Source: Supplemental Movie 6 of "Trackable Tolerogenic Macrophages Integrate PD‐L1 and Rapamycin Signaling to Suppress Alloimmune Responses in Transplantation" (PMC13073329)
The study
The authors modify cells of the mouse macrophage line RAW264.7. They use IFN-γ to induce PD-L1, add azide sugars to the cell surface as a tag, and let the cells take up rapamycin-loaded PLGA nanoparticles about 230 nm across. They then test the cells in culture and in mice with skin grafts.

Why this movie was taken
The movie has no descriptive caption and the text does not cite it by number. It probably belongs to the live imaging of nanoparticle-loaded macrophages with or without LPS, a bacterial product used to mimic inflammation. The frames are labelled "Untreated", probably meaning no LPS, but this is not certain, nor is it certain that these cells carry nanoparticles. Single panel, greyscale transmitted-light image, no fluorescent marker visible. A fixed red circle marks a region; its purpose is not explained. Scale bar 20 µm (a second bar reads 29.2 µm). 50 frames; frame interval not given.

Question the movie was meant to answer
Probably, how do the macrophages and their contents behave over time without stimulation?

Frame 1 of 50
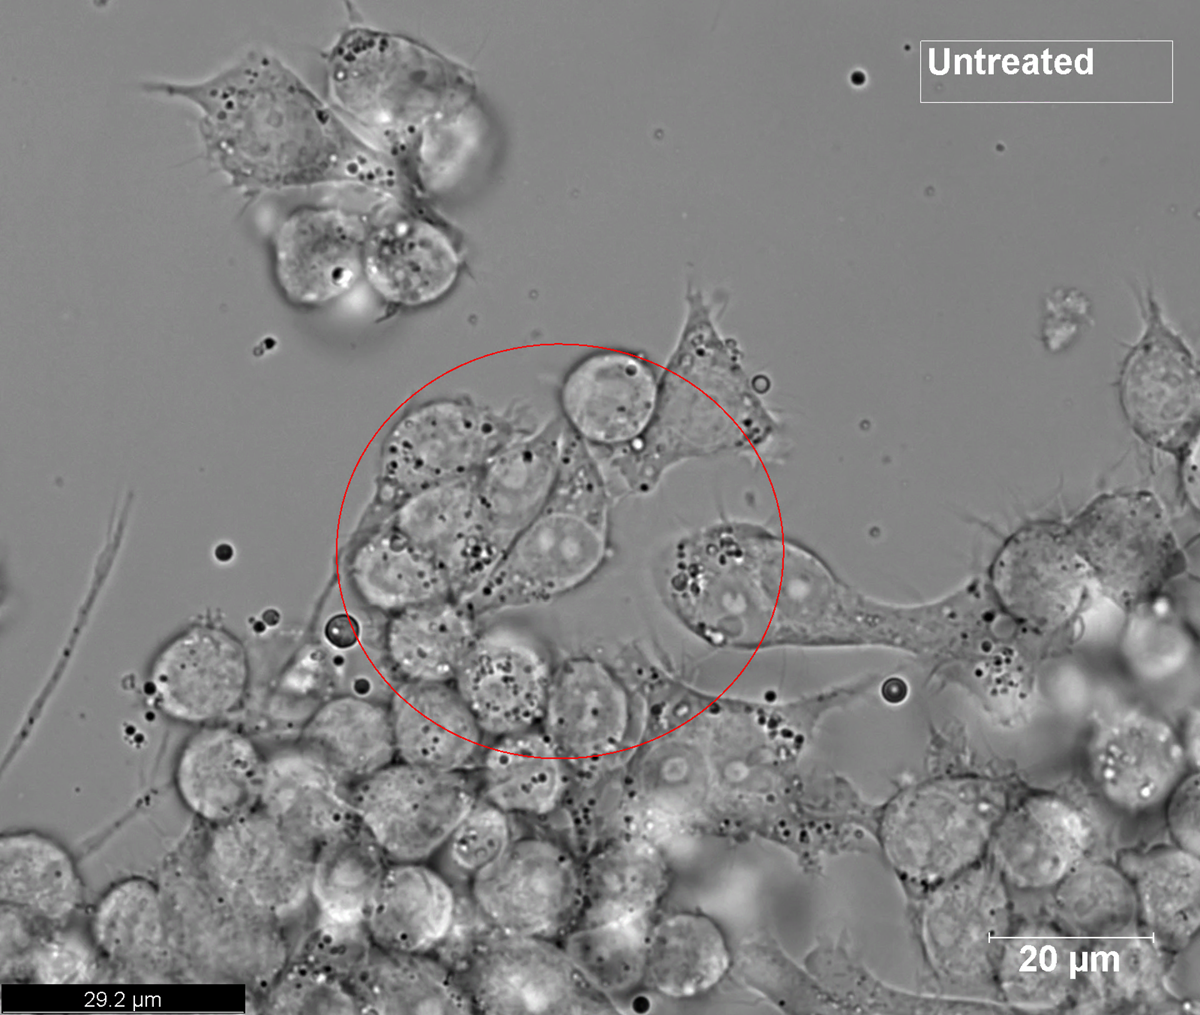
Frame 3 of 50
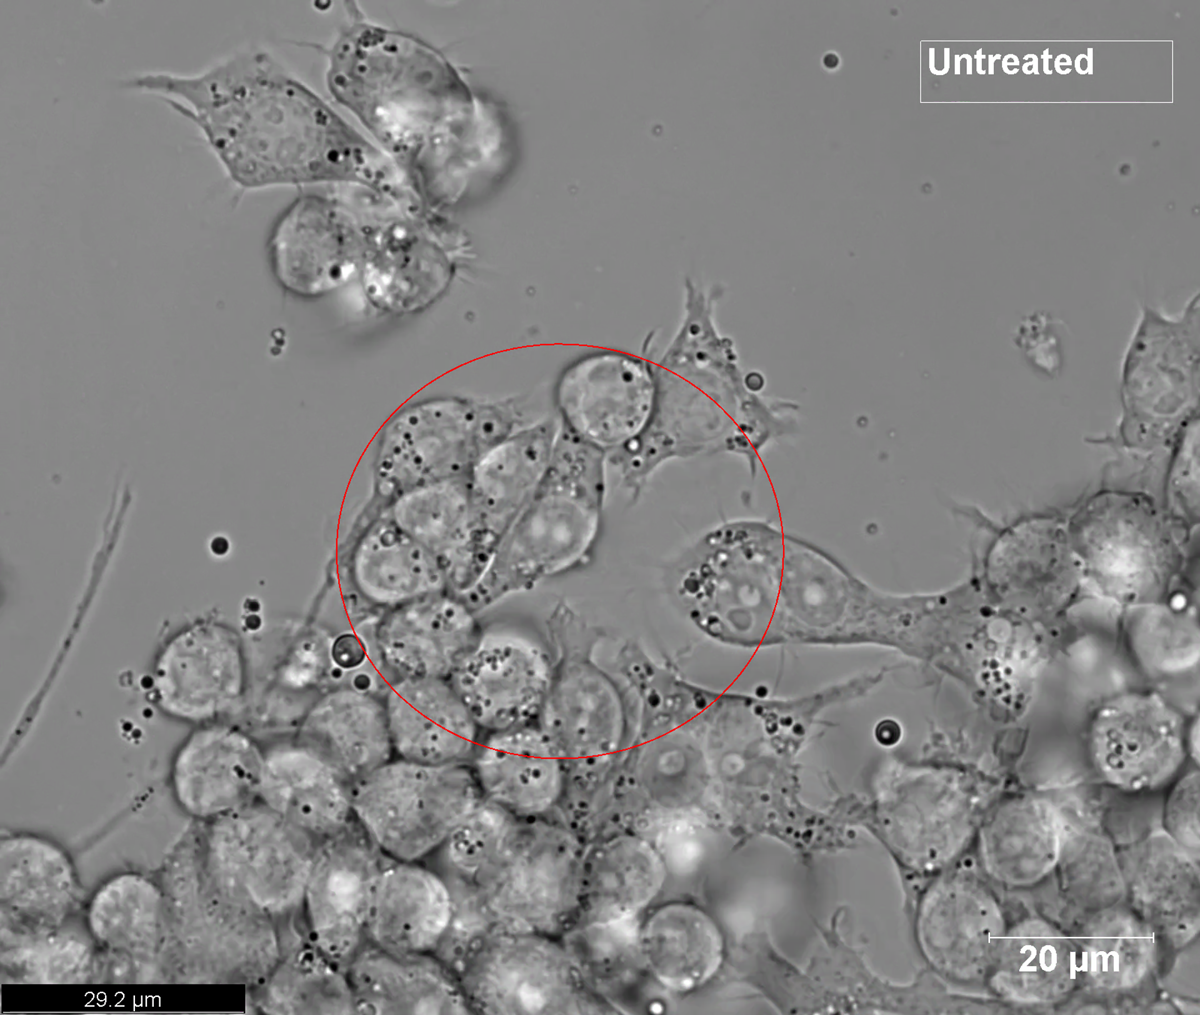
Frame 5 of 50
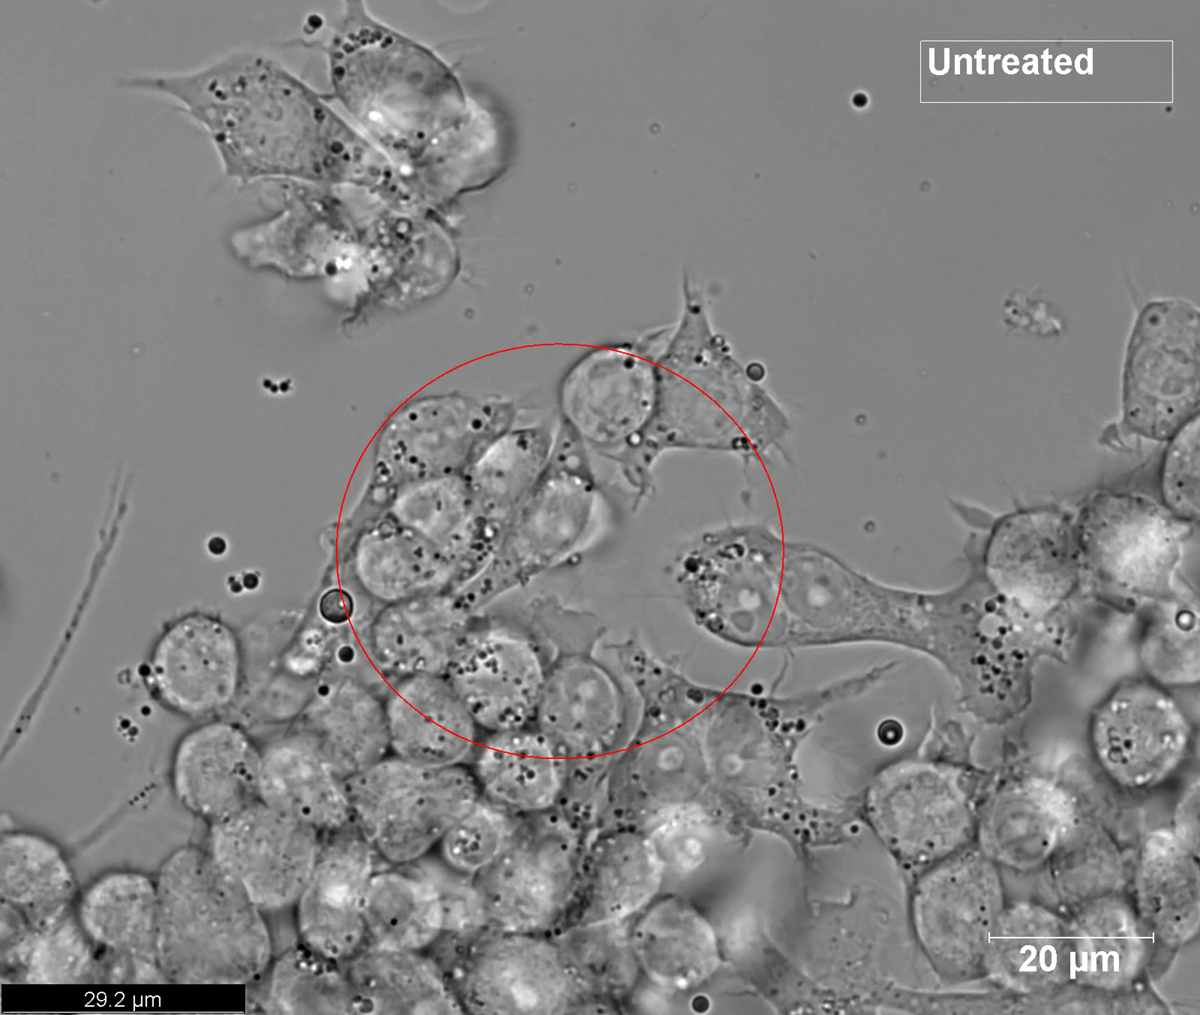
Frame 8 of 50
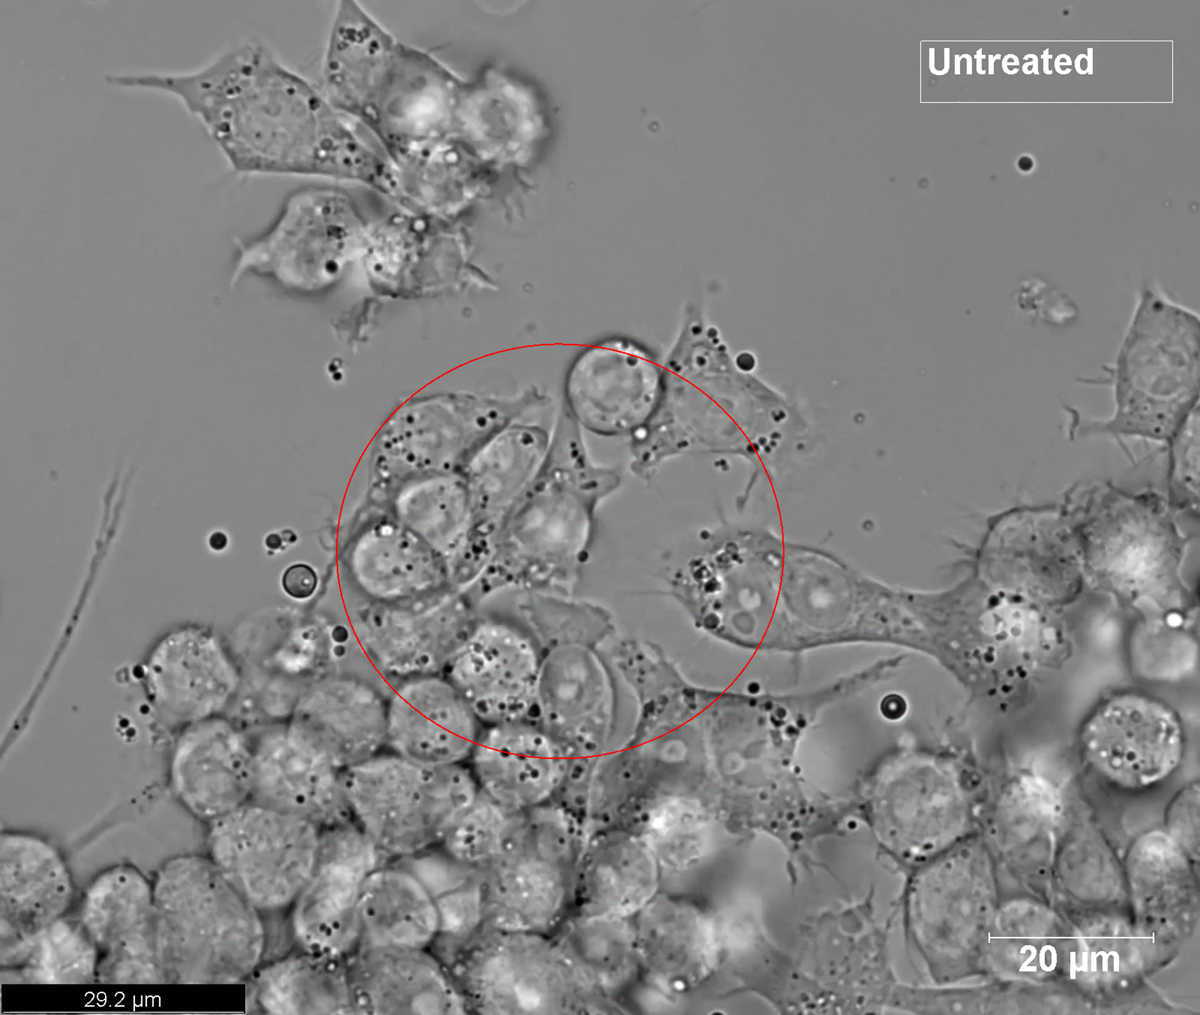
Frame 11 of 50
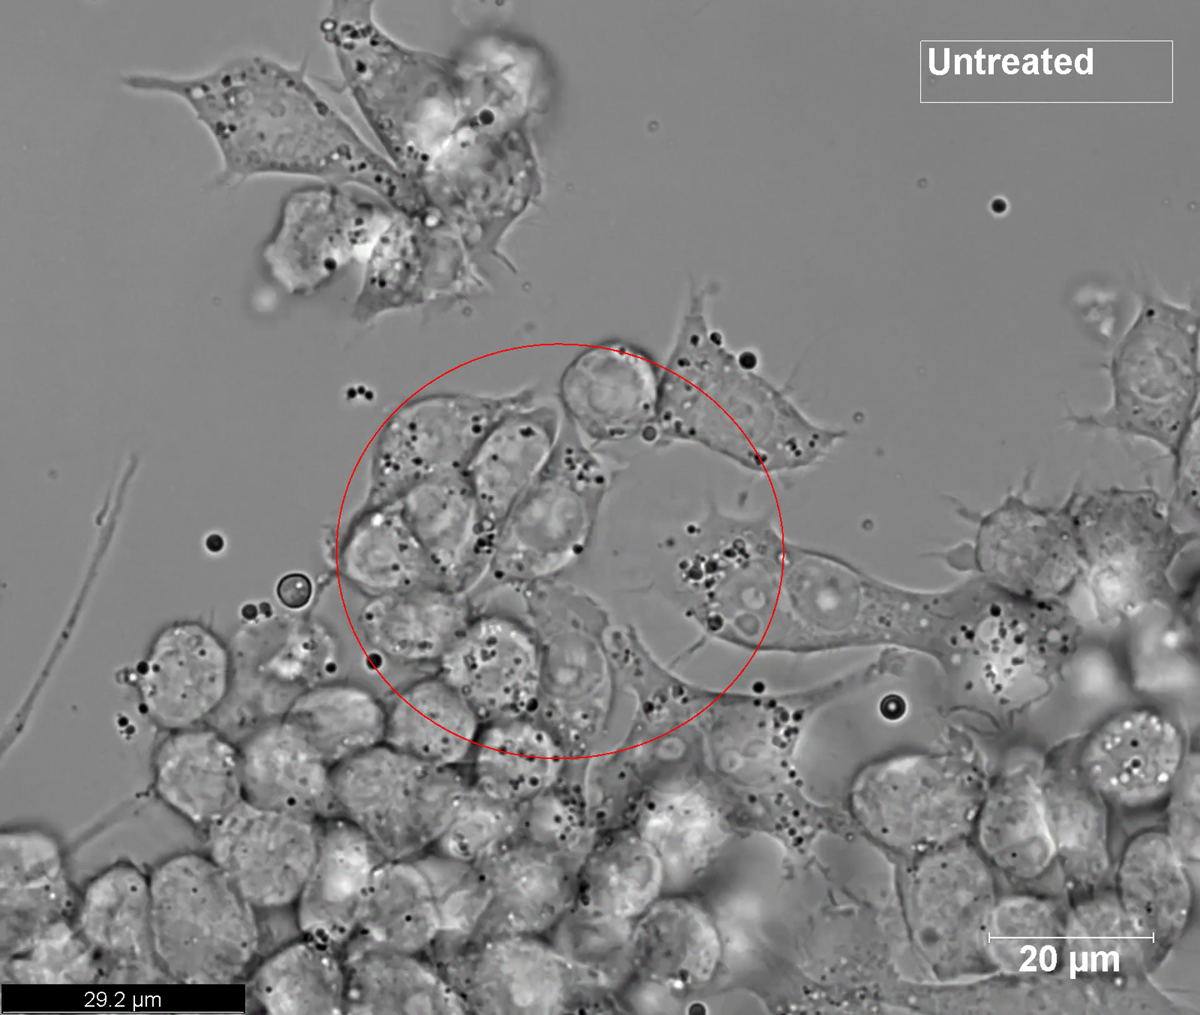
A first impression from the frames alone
Free spheres seem to become more numerous in an unstimulated culture. Seen: the open medium holds only a few spheres in the first frames, but many dark or ring-like spheres lie beside the circle, below the isolated group and near the fan cell by frames 40-50. The notes follow single spheres and do not remark on the rise. Inference: cells may expel or shed particle material without LPS, clumps may settle late, or drift may bring them in from outside the field. If they came from cells, this would be baseline leakage, which bears directly on the movie's likely question. No discharge event was clearly seen.

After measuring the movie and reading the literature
Loose particles drift in; release not shown
Loose fluorescent spheres do increase beside these unstimulated macrophages, but the newcomers that can be traced cleanly come in across the picture edge and no expulsion from a cell is seen, so the rise is not good evidence that the cells leak their cargo.

What is missing comes first. No cell-free dish, washed dish, z-stack or second untreated field exists here, so the source of the spheres is inferred. Traced arrivals at the field edge net only about three spheres, against a rise of about seven larger ones.

The first reader's observation is right. In the untreated field dark spheres in open medium rise from about 13 to 23 per frame, and larger ones from 3.5 to 10.8. The red channel agrees, from about 4 to 14, and the overlay shows that many of the larger ones carry the red label. Focus is constant. The left strip of medium holds no red spot for twenty frames and is then occupied.

The leakage reading is not supported. An automatic test found eight bright arrivals, seven within 100 px of the field edge. The eighth looks like a linking jump. Four of the seven also adjoin the top cell group and are ambiguous; the three that lie clear of cells, in frames 27, 32 and 44, all appear at the left edge. No clear expulsion was seen in the crops inspected. Two spheres first seen beside right-hand cells remain open. One began blurred and sharpened, with nothing bright there in the ten frames before, which fits arrival from another plane but does not exclude the upper face of a cell.

Motion is diffusive: squared displacement grows about linearly for a 4.2 µm and a 1.7 µm sphere. With standard viscosity this implies roughly 10-30 s per frame, a movie of some 8-25 minutes, and sinking fast enough for late settling to be feasible. These are inferences.

Evidence against my reading: bright spots in the cell mask fall by about four while open medium gains six, and cell-area red falls slightly. Transfer out of cells would give this; so would spheres crossing a fixed mask and duplicate detections on the saturated sphere. I therefore put loose particles at 75% and cell expulsion at 12%.

The paper reports basal drug loss of 10.8% over 36 h from cell pellets and cites time-lapse movies as confirming release. Figs 2 and 3 do not plot particles; Fig S12 was unavailable. In the single LPS field the count rises from 22.4 to 26.3; with one field each, no comparison can be drawn. The nearest papers opened say that residual particles must be removed before exocytosis is inferred and that sedimentation with diffusion is an established route. What is left is a caution about this one field: free spheres alone do not show release.

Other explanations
1. Expulsion by cells without LPS: about 12% as main cause. For: two spheres first seen beside cells (frames 28, 31), four edge arrivals that also adjoin the top group, bright spots in the cell mask falling by about 4. Against: 0 clear expulsions seen; no in-focus precursor for the frame-28 sphere; left-hand arrivals far from cells. For the frame-31 sphere the local maximum reached 127 in frame 24, so a precursor cannot be excluded.
2. Spheres already present crossing from the cell mask into the open mask (fixed mask, sphere motion, rim duplicates): about 8% as main cause of the counted rise, and a likely contributor to the red count. For: total count above 150 rises by only 2.2; the large sphere moved this way. Against: left strip goes from empty to occupied. A recount restricted to medium more than 50 px from cells was not run.
3. Settling alone, without lateral entry: about 4%; likely contributor. For: blurred-to-sharp arrival. Against: entries at the left edge.
4. Focus or display change: about 1%. Against: constant sharpness, two channels agree.
5. Weak flow instead of diffusion: variant of the main reading. One small sphere has a mean vertical step of -1.46±0.48 µm per frame; the large one does not show superlinear MSD.

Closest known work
PMC13073329 (source, opened): same cells, basal drug loss measured chemically over 36 h; does not trace free spheres.
PMC8827143 (opened at passages; nearest for method): residual particles must be removed from the medium before an extracellular rise is read as exocytosis. Same caveat; other particles and cells.
PMC3012653, ISDD (opened at passages; nearest for mechanism): sedimentation plus diffusion carries particles and agglomerates to cultured cells. Same physics, not this movie.
PMC6263108 (opened at passages): PLGA-doxorubicin-loaded M1 macrophages release drug, exocytosis supposed; bulk measures.
PMC12348891 (opened at passages): quantum-dot exocytosis from RAW264.7 is limited.
PMC5095060: seen only as a search result.
Left as new: only the count and arrival analysis of this one field; no new biology.

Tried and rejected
LPS red counts: unusable because of a saturated clump; transmitted-light count used. First MSD of the large sphere failed on segmentation, redone. Automatic full tracks break because steps are 20-40 px; the arrival test was used for origins. That test recovers edge entries visible by eye (frames 27, 44) but missed the frame-28 and frame-31 spheres and reports a linking jump as an arrival. The binomial p of my first version (about 0.004) is withdrawn: it counted that jump and arrivals that adjoin cells. My first claim that late spheres are mostly 50-200 px from cells is also withdrawn; it holds for some tracks only. Not run: recount far from cells, hand-verified tracing of every new sphere, any test of dim spheres. Paper passages were read before the measurements, not after.

